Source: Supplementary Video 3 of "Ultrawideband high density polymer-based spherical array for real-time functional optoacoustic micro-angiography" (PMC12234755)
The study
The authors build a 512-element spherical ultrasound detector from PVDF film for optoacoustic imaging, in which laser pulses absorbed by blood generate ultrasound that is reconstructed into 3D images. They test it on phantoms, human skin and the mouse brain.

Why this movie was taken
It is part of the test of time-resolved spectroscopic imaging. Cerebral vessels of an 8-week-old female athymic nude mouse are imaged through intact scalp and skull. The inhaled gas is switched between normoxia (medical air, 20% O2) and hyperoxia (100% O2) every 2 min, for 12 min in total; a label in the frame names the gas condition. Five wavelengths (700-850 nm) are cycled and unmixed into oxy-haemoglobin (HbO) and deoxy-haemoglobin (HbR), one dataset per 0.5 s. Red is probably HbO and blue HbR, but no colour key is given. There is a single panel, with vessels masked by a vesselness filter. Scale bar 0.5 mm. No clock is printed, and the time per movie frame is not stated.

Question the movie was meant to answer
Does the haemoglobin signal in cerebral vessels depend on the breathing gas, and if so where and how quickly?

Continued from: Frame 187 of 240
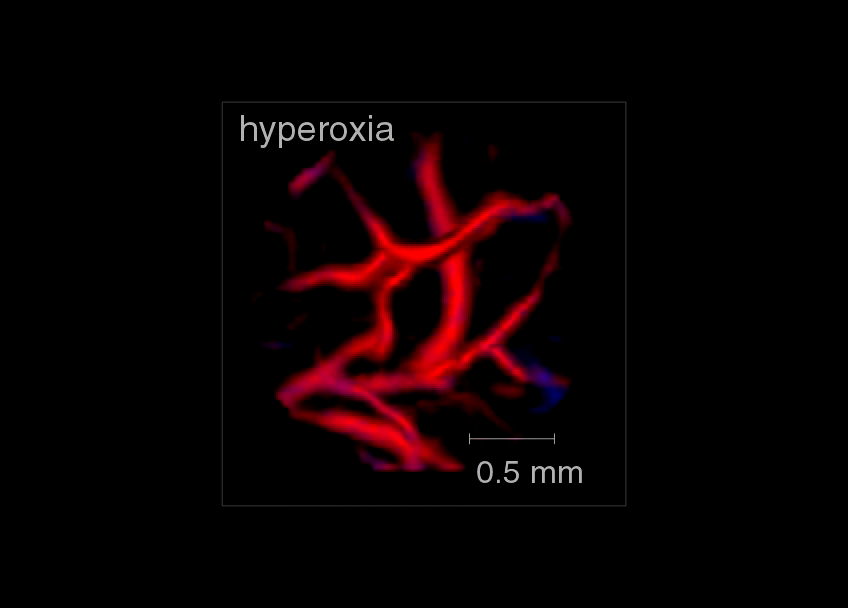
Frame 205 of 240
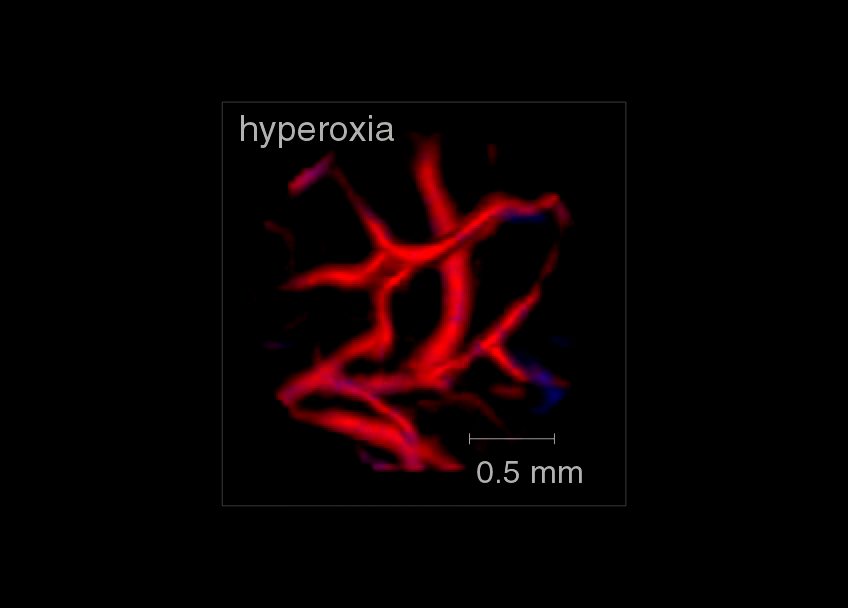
The cortex is close to a plateau in its oxygen-sparing state. The trunk is about as HbO-rich as when last noted, near the display's ceiling, and dissolved oxygen probably still covers part of tissue demand. A slow gain continues where there is still room for it: in the large-vein junction, the lowest large vein and the artery's upper side branch. Full adjustment of delivery, flow and consumption therefore takes longer than the first steep rise; at 0.5 s per frame, about half a minute has passed since the gas changed. The junction is still more mixed than the trunk and the edge patch still HbR-rich, so the regional differences persist although they narrow.

In this frame alone, the forked vessel becomes more mixed between fork and trunk while both limbs beyond the fork stay HbO-rich. The trunk's middle and the artery near its crossing also slip slightly. These are within flicker, and no vessel visibly changes calibre.

The gas label has changed only once so far, at frame 145, so every hyperoxia frame belongs to the same oxygen period.

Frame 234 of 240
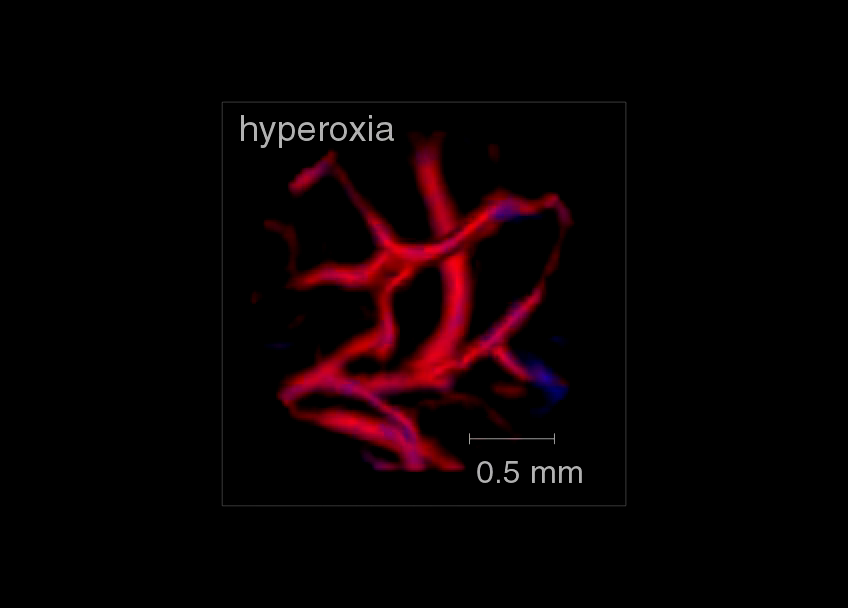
The cortex was still in its oxygen-sparing plateau until just before this frame: the trunk and large presumed veins held strong HbO weighting over several frames, and the forked vessel was HbO-rich again between fork and trunk, so its earlier dip there did not last.

Now the artery and its side branches, the forked vessel and the veins all shift toward HbR in one frame, while the gas label still reads hyperoxia. A return to air should mainly lower venous saturation and leave the artery nearly full; here the artery falls clearly, with no visible venous lag. This therefore looks like the same swing seen earlier, probably breathing motion or laser drift. A slight sideways shift in the limb below the artery's branch point leans toward motion, though masking could also alter its outline.

The trunk remains more HbO-weighted than on air, so the dip does not show that the oxygen response has ended; whether the veins recover afterwards will test this.

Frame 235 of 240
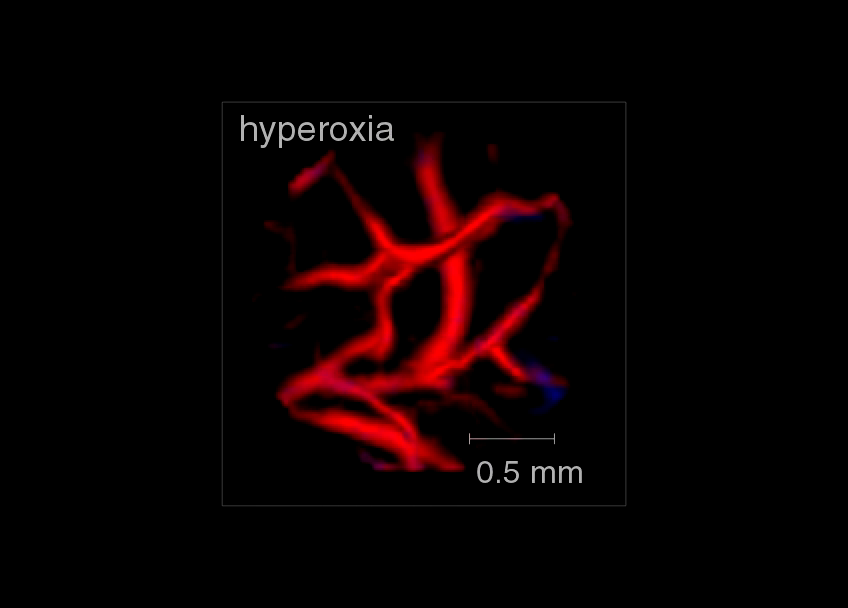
The cortex's oxygen-sparing state has outlasted this second dip: the trunk and most of the large presumed veins return to strong HbO weighting, well above their level on air. The dip was therefore not the start of a return to air-breathing balance, and tissue is probably still drawing less oxygen from haemoglobin.

Artery, side branches, forked vessel and veins all regain HbO in one frame, without visible widening or venous lag. Well-oxygenated blood refilling the network should reach the artery first, although a slow frame interval could hide that order. Motion or laser drift remains the likelier cause.

The limb below the artery's branch point regains its earlier outline, but the trunk does not visibly move. The earlier sideways shift is thus weaker evidence for motion than I suggested, since moving the whole head should displace both; masking may explain it.

The large-vein junction stays somewhat mixed and the edge patch's core HbR-rich.

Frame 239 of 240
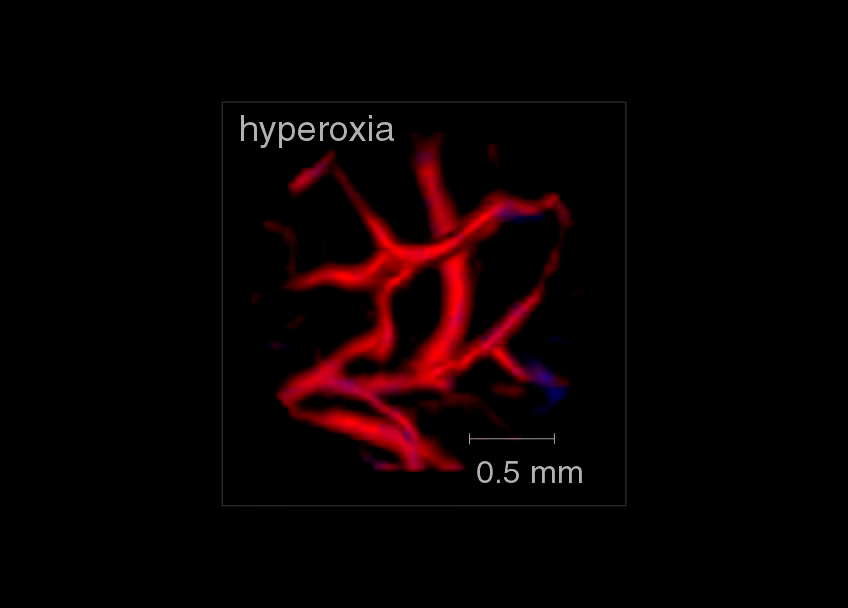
The cortex is still in its oxygen-sparing state as the movie nears its end: through small fluctuations, the trunk and large presumed veins stay well above their level on air, so less oxygen is probably still being unloaded from haemoglobin. The large-vein junction remains slightly more mixed than the trunk, and the edge patch HbR-rich.

The artery's branch point, the trunk and the forked vessel shift slightly toward HbR, recover in the next frame, then shift again now. Extraction alone cannot explain a change that includes the artery, and nothing visibly narrows. Breathing motion between the wavelengths of one dataset could produce such an alternation, as could laser fluctuation; both remain guesses.

Overall, the movie supports a gas-dependent rise in HbO weighting in veins, arterial side branches and thin vessels; the artery's core shows less because it is close to the display's ceiling. The rise began within a few frames of the label change and became steep over the next 15-20, first in the trunk and large veins. No return to air follows hyperoxia, so reversibility is untested and slow drift is not fully excluded.

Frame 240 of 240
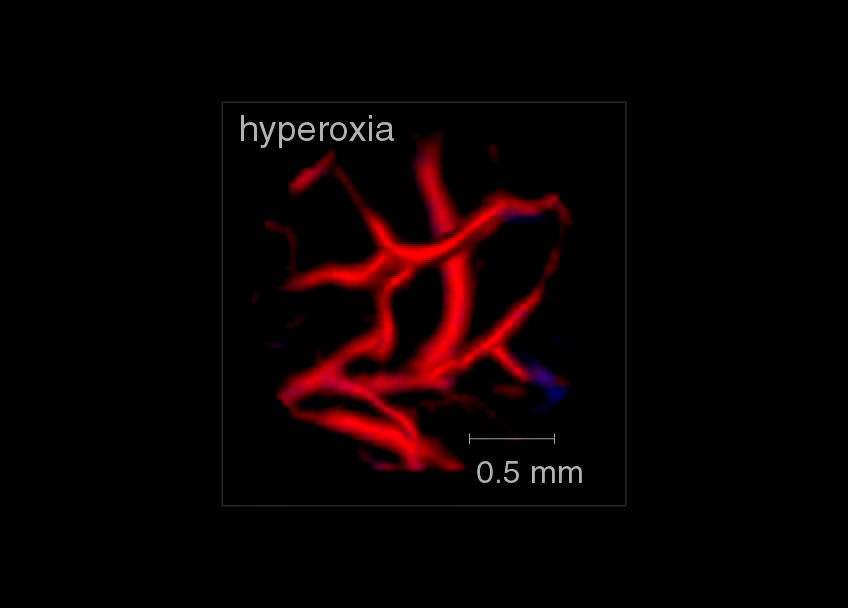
The cortex ends the movie still sparing haemoglobin-bound oxygen: the trunk and most of the large presumed veins stay well above their level on air, so dissolved oxygen probably still covers part of tissue demand.

The last small dip reverses in the artery's branch point, the forked vessel and the thin vessel over the large veins, which all regain HbO weighting. The veins do not follow uniformly: the middle of the trunk gains, but its upper part becomes slightly more mixed along one flank. A real fall in oxygen extraction should raise connected veins together, so this patchwork is best treated as flicker. No vessel visibly changes calibre, and the edge patch stays HbR-rich.

The movie therefore ends about 95 frames into a single oxygen period. With 2 min gas periods, the 144 normoxia frames can be no more than about 0.8 s apart; 0.5 s apart, they make this a 2 min excerpt around one switch. On that scale the response began about 2 s after the label changed and was nearly complete about 20-25 s after it. Its reversibility is not tested here.

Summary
Arteries deliver oxygen-rich blood, tissue removes oxygen, and veins return blood richer in HbR. Under normoxia (frames 1-144), the presumed artery is most HbO-weighted and the trunk and large veins stay mixed, at a reproducible level. Brief network-wide swings, with HbO and HbR exchanging almost equally, recur under both gases; around frames 36-56 they come about every four frames. They show no artery-to-vein lag, so breathing motion or laser fluctuation is likelier than true desaturation. At frame 140 the network steps toward HbR. The label changes to hyperoxia at frame 145. The trunk and connected large veins rise from about frame 149, the artery's side branches and forked vessel from about 157-163; all are near plateau by about 190, with slow gains to about 220. The HbO share of the displayed signal (not calibrated saturation) rises from about 46 to 95% in the trunk and from 52 to 98% in the side branches. The trunk looks slimmer only because its HbR-weighted flanks fade; HbO width does not change. Dissolved oxygen meeting tissue demand probably contributes. Two-minute gas periods allow at most about 0.8 s per frame; at 0.5 s the movie is a 2 min excerpt around one switch.

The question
Yes for one switch. HbO weighting is higher under hyperoxia in the trunk, large veins, side branches and thin vessels. The artery's core gains less, being near the display's ceiling. The edge patch stays HbR-rich, but its HbR signal falls by about half. If frames are 0.5 s apart, the large veins begin to rise about 2 s after the label change, are half-way at about 8 s and reach 90% at about 22 s; the side branches start at about 6-9 s and catch up. The label may not mark exactly when the gas reached the animal. No return to air is seen, so reversibility is untested and slow drift is not fully excluded.

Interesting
First, the presumed veins rise several seconds before branches of the presumed artery, although oxygen should reach arteries first. The ceiling does not explain this, since both groups start near an even mixture. Some vessel identities may be wrong, scalp vessels may be included, or depth-dependent unmixing error may distort timing; linear unmixing is known to misjudge saturation (PMC4931322). The order is clear in this movie, its cause is not. Flow direction and depth-resolved views over repeated switches would test it.

Second, the side branches gain as much as the veins. Low arterial saturation on air is one explanation, but in other mice saturation was similar under isoflurane and awake in air (PMC6737457) and did not differ significantly between isoflurane in air and in oxygen (PMC3216951). In human retina, oxygen raises venules by about 25 points and arterioles by about 2.5 (PMC4456093). The branches may therefore be venous or biased by unmixing. Arterial blood gases would help.

Third, the step toward HbR at frame 140 precedes the gas label. Shallower breathing, a disturbance while changing gas, or laser drift could cause it; confidence is low. Respiration and laser-energy records would separate them.

